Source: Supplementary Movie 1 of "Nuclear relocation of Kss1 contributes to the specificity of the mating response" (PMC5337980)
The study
The author tags the endogenous Kss1, a MAP kinase shared by the mating and filamentous growth pathways, with a yellow fluorescent protein. Live Saccharomyces cerevisiae cells (W303 background) are filmed by time-lapse while they are treated with mating pheromone, to study where the kinase is in the cell and how this relates to signalling.

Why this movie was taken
It is the wild-type reference (strain ySP370), to which mutants are compared. Three panels show the same field: left, brightfield; middle, CFP-tagged histone (cyan), marking the nuclei; right, Kss1-YFP (mCitrine, yellow; display range 100-400). Pheromone (α-factor, 1 µM final) is added at time 0. Cells sit on the bottom of a coated well at 30 °C, imaged by widefield epifluorescence with a 40X oil objective. The printed clock runs from -3 to +14 min over 18 frames, consistent with about 1 min per frame. No scale bar is visible in the frames shown.

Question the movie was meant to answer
Does the distribution of Kss1 within the cell change after pheromone is added, and if so, how and when?

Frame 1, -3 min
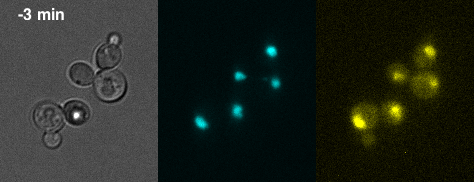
These budding yeast respond to α-factor, so they are presumably MATa haploids, able to sense a partner's pheromone and prepare to mate. From other work, α-factor binds the receptor Ste2 and frees Gβγ, which recruits the scaffold Ste5 to the membrane. Ste20, Ste11 and Ste7 then pass the signal to the MAP kinases Fus3 and Kss1. Inactive Kss1 is known to bind the transcription factor Ste12 and its Dig1/Dig2 repressors in the nucleus, helping to hold mating and filamentation genes down; once phosphorylated, it relieves that repression. The experiment asks whether pheromone changes where Kss1 sits.

Three minutes before pheromone, Kss1 is concentrated in the nucleus: in all five cell bodies its brightest patch coincides with the histone mark, over a weaker cytoplasmic pool. The amount of contrast differs from cell to cell, strongest in the lower budded mother and weaker in the two touching cells of the upper cluster, perhaps through expression or focus. Two mothers carry small buds, and the larger of these buds holds dim Kss1 but no visible histone, so its nucleus has not yet divided into it. The cells are therefore cycling asynchronously, which matters because G1 cells are known to respond best to pheromone. Steady-state enrichment does not tell us whether Kss1 is tethered or shuttling.

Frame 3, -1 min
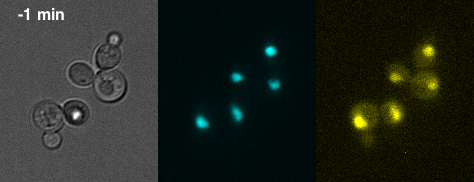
Kss1 keeps its nuclear enrichment through the pre-stimulus baseline: in every cell body it still peaks over the histone mark, with no consistent gain or loss in the cytoplasm. Where nuclei move or change shape, Kss1 follows, most clearly in the unbudded-looking lower cell, whose nucleus appears more elongated. This is the resting variation against which a pheromone response must be judged.

Two touching cells in the upper cluster may be a mother and daughter that divided recently. Each nucleus carries roughly a quarter to a third less histone signal than the other three, as expected if their DNA is not yet replicated, though reporter level could also differ between cells. At -3 min a faint histone speck lay between them, close to the larger cell's nucleus; it became a short tail on that nucleus at -2 min and has now been drawn in. Trailing chromatin after anaphase could look like this, since in yeast the rDNA-bearing arm of chromosome XII is known to separate last, but so could a passing protrusion of an interphase nucleus. Whether cytokinesis is complete cannot be seen.

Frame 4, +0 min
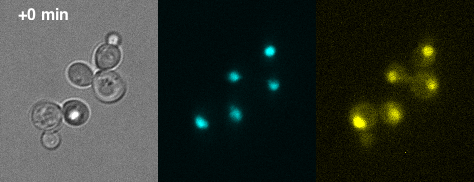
Kss1 is still in its resting distribution as the pheromone goes in. In all five cell bodies it peaks over the histone mark, with a weaker cytoplasmic pool, and the larger bud of the lower mother still holds dim Kss1 without a nucleus. In the three upper cells the nuclear peak has even sharpened a little since -3 min, but histone has sharpened too in the two larger ones, so focus may explain part of it. The unbudded-looking lower cell goes the other way, with a rounder, softer Kss1 patch and more signal around it. Its histone mark has softened as well, so a turned or slightly defocused nucleus probably accounts for this, although an early start of release cannot be excluded in that cell.

The lack of a shared response is uninformative about signalling, because α-factor may have only just reached the cells, or not yet. In other work, receptor activation and Ste5 recruitment take seconds to a few minutes, and MAP kinase phosphorylation follows within minutes, so any relocation should come later.

In the upper pair both nuclei are now compact, with no histone tail. This alone does not date their last division.

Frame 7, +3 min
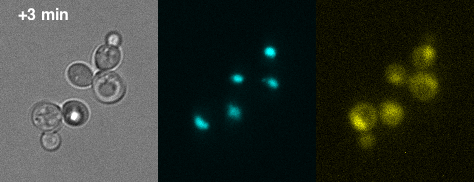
Kss1 is now leaving the nucleus and filling the cytoplasm. In all five cell bodies the nuclear peak falls, to between about 60 and 80% of its resting level, and the cytoplasm brightens in most of them, least in the smaller cell of the upper pair. The lower mother's bud, which has no nucleus, gains about a third. Gains there argue for redistribution rather than bleaching or degradation, and the still-distinct histone marks rule out focus as the main cause. The shift is slight at +1 min, steepest by +2 min and continuing more slowly at +3 min. The lower mother's loss is if anything underestimated, because its resting peak saturates the display.

Probably Ste7 phosphorylates Kss1, loosening its hold on Ste12 and Dig1/Dig2 so that it is exported or no longer retained; the movie does not show phosphorylation or binding.

Both budded mothers respond, so release is not confined to unbudded cells, though they keep clear residual enrichment. The larger cell of the upper pair and the unbudded-looking lower cell now have the weakest peaks, but neither nucleus is emptied. A short histone tail points from the larger upper cell's nucleus toward its partner again, so the tail comes and goes and is more like nuclear deformation than trailing anaphase chromatin.

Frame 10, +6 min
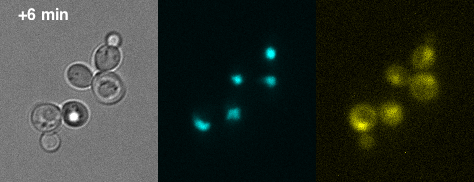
Kss1 has settled into a new, partly delocalised distribution. After the fast loss at +1 to +3 min, the balance between nucleus and cytoplasm changes little through +6 min, with nuclear Kss1 roughly a quarter to a third below rest, and the bud without a nucleus keeps its dim Kss1. All five cell bodies still peak over the histone mark, most clearly the lower budded mother; the larger cell of the upper pair carries a modest Kss1 band over its nucleus and is not emptied. Probably import and export, or binding and release, have reached a new balance, and the remaining nuclear pool could include Kss1 still bound to Ste12 or active on nuclear targets. The movie cannot separate these.

The lower mother's nucleus becomes more crescent-shaped and Kss1 follows its curve beside a dimmer area, probably a vacuole that excludes the kinase. No cell has begun a mating projection, which normally takes longer.

The larger upper cell's nucleus has moved closer to its partner and keeps a faint taper toward it through +6 min, another sign that this nucleus changes shape without dividing.

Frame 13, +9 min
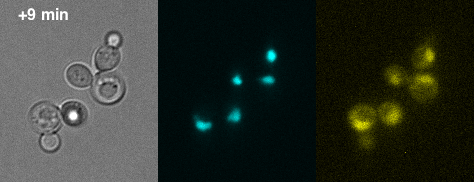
Kss1 partly returns to the nucleus in two of the five cells, while the others hold the delocalised distribution reached by +3 min. In the upper budded cell the nuclear peak grows again from +7 min and by +9 min has regained about a third of what it lost, as the cytoplasm around it dims. The larger cell of the upper pair likewise shows a clearer Kss1 band over its histone mark. Their histone marks stay about as sharp as before, so focus alone does not explain the gain, although in the larger cell the nucleus has flattened beside a dimmer area, probably a vacuole, and compaction could contribute. A partial return under continuing pheromone would fit some re-binding or re-import as negative feedback trims the signal, but this is a guess.

The lower budded mother, the unbudded-looking lower cell and the smaller upper cell show no clear return, so recovery differs from cell to cell. The lower mother's bud still holds dim Kss1 but no nucleus.

The larger upper cell's nucleus again tapers faintly toward its partner, as a repeatedly deformed nucleus would. No cell has formed a mating projection.

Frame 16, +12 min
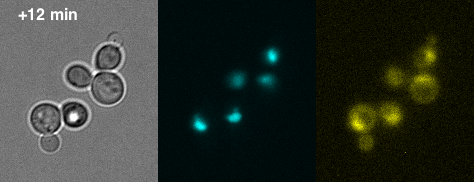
Kss1 keeps a mixed distribution under continuing pheromone: it is still below resting nuclear levels in every cell, but the upper budded cell and the larger upper cell hold the nuclear Kss1 they regained from +7 min. The larger cell's band persists through +11 min and into +12, so it was no flicker. The lower budded mother also keeps a clear peak over its histone mark.

At +12 min the focal plane shifts, so the smaller upper cell's softer Kss1, matched by a blurred histone mark, should not be read as further export. The same shift brings the unbudded-looking lower cell's nucleus into its sharpest view of the movie, and its Kss1 peak is still about a quarter below rest. Loss from that nucleus is therefore real and not only a matter of focus.

The new plane also shows the cytoplasmic pool better: Kss1 fills the lower mother's bud, still without a histone mark, and is faintly visible in the tiny upper bud. In the larger upper cell and the lower mother it surrounds dim areas, probably vacuoles that exclude it. No cell has formed a mating projection, so relocation clearly precedes any visible change in shape.

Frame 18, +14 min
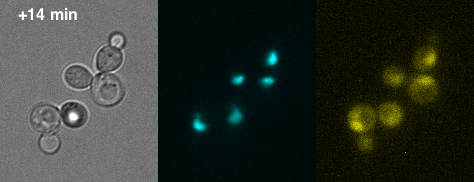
Kss1 ends the movie still partly delocalised. Pheromone has produced a fast loss of nuclear enrichment, within about three minutes, followed by a stable low state in three cell bodies and a partial return in two. The lower mother's bud keeps its Kss1 and still has no histone mark. A lasting shift under continuing α-factor suggests weaker nuclear retention or altered transport, though the movie cannot tell these apart or show kinase activity.

The upper budded cell and the larger upper cell hold the nuclear Kss1 they regained; both end below their level at 0 min, but the larger cell is back near the weaker, less sharply focused peak it had at -3 min. Its touching partner regains a sharp histone mark as focus returns, without a matching recovery of Kss1. The unbudded-looking lower cell shows flatter Kss1, but its histone has blurred too, so loss beyond what it showed at +12 min is not established.

The larger upper cell's nucleus also tapers away from its partner at +13 min, which fits an interphase nucleus changing shape rather than anaphase. No mating projection has formed.

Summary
Kss1 in resting yeast is concentrated in the nucleus. From other work, it binds Ste12 and Dig1/Dig2 there and helps keep mating and filamentation genes repressed. α-Factor acts through Ste2, Gβγ and the Ste5-associated kinase cascade to activate Kss1 and Fus3.

From -3 to 0 min, Kss1 peaks over the histone mark in all five cell bodies, above a weaker cytoplasmic pool. After pheromone, nuclear enrichment falls slightly by +1 min, most steeply by +2 min and more slowly to +3 min, leaving the nuclei roughly a quarter to a third below rest, while the cytoplasm of most cells and a bud without a nucleus brighten. Total signal falls only about 6%, so Kss1 redistributes rather than simply being degraded or bleached. Three cell bodies then stay at this level to +14 min; the upper budded cell and the larger cell of the upper pair regain about a third of their loss from +7 min. Probably phosphorylation weakens nuclear retention or alters transport, and import and export reach a new balance; the movie shows neither phosphorylation nor binding. No mating projection forms, so relocation precedes any visible change in cell shape.

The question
Yes: Kss1 partly leaves the nucleus for the cytoplasm within about three minutes of pheromone, and a reduced nuclear level persists to +14 min, with slight recovery in two cells. The movie answers whether and when clearly for this field. Compare 0 min with +3 and +6 min for the loss, then +9 and +14 min for what follows. The fall in nuclear contrast together with cytoplasmic gain is the key evidence. In the study's companion movie of cells lacking Ste5, given the same addition, nuclear Kss1 stays within about 10% of its starting level overall, so the shift depends on the pheromone cascade and not on handling or imaging.

How is answered only partly. The movie cannot separate release from a nuclear anchor, faster export or slower import, or tie the shift to kinase activity. In the companion movie without Ste12, Kss1 starts less nuclear and loses only about 15%, which favours release from an anchor. With five cell bodies, widefield blur, focus drift and a saturated resting peak in the lower mother, the size of the shift needs more cells.

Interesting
Both budded mothers lose nuclear Kss1 with the others. In other work, Cdk1 blocks Ste5 membrane recruitment around cell-cycle Start, so relocation may tolerate weak signalling or these cells may have passed the block. Their response is fairly certain, their cell-cycle stage is not. Add a Whi5 or Cdk1 reporter and a MAP kinase activity sensor.

Kss1 partly returns to two nuclei while pheromone is still present, and a nuclear peak remains in the lower mother throughout. Negative feedback, re-binding to Ste12 or nuclear flattening could explain the return. The gain is likely in the upper budded cell, less sure in the other, and its cause is a guess. Follow more cells for longer with a MAP kinase activity sensor, and measure FRAP in wild-type and ste12Δ cells.

Two nuclei change shape: the lower mother's becomes crescent-like by +6 min, and the larger upper cell's flattens by +9 min, both beside probable vacuoles. Vacuoles may press on them, or pheromone may alter nuclear positioning. The shape change is fairly certain, a pheromone effect is not. Image nuclear envelope and vacuole markers in 3D, with and without pheromone.

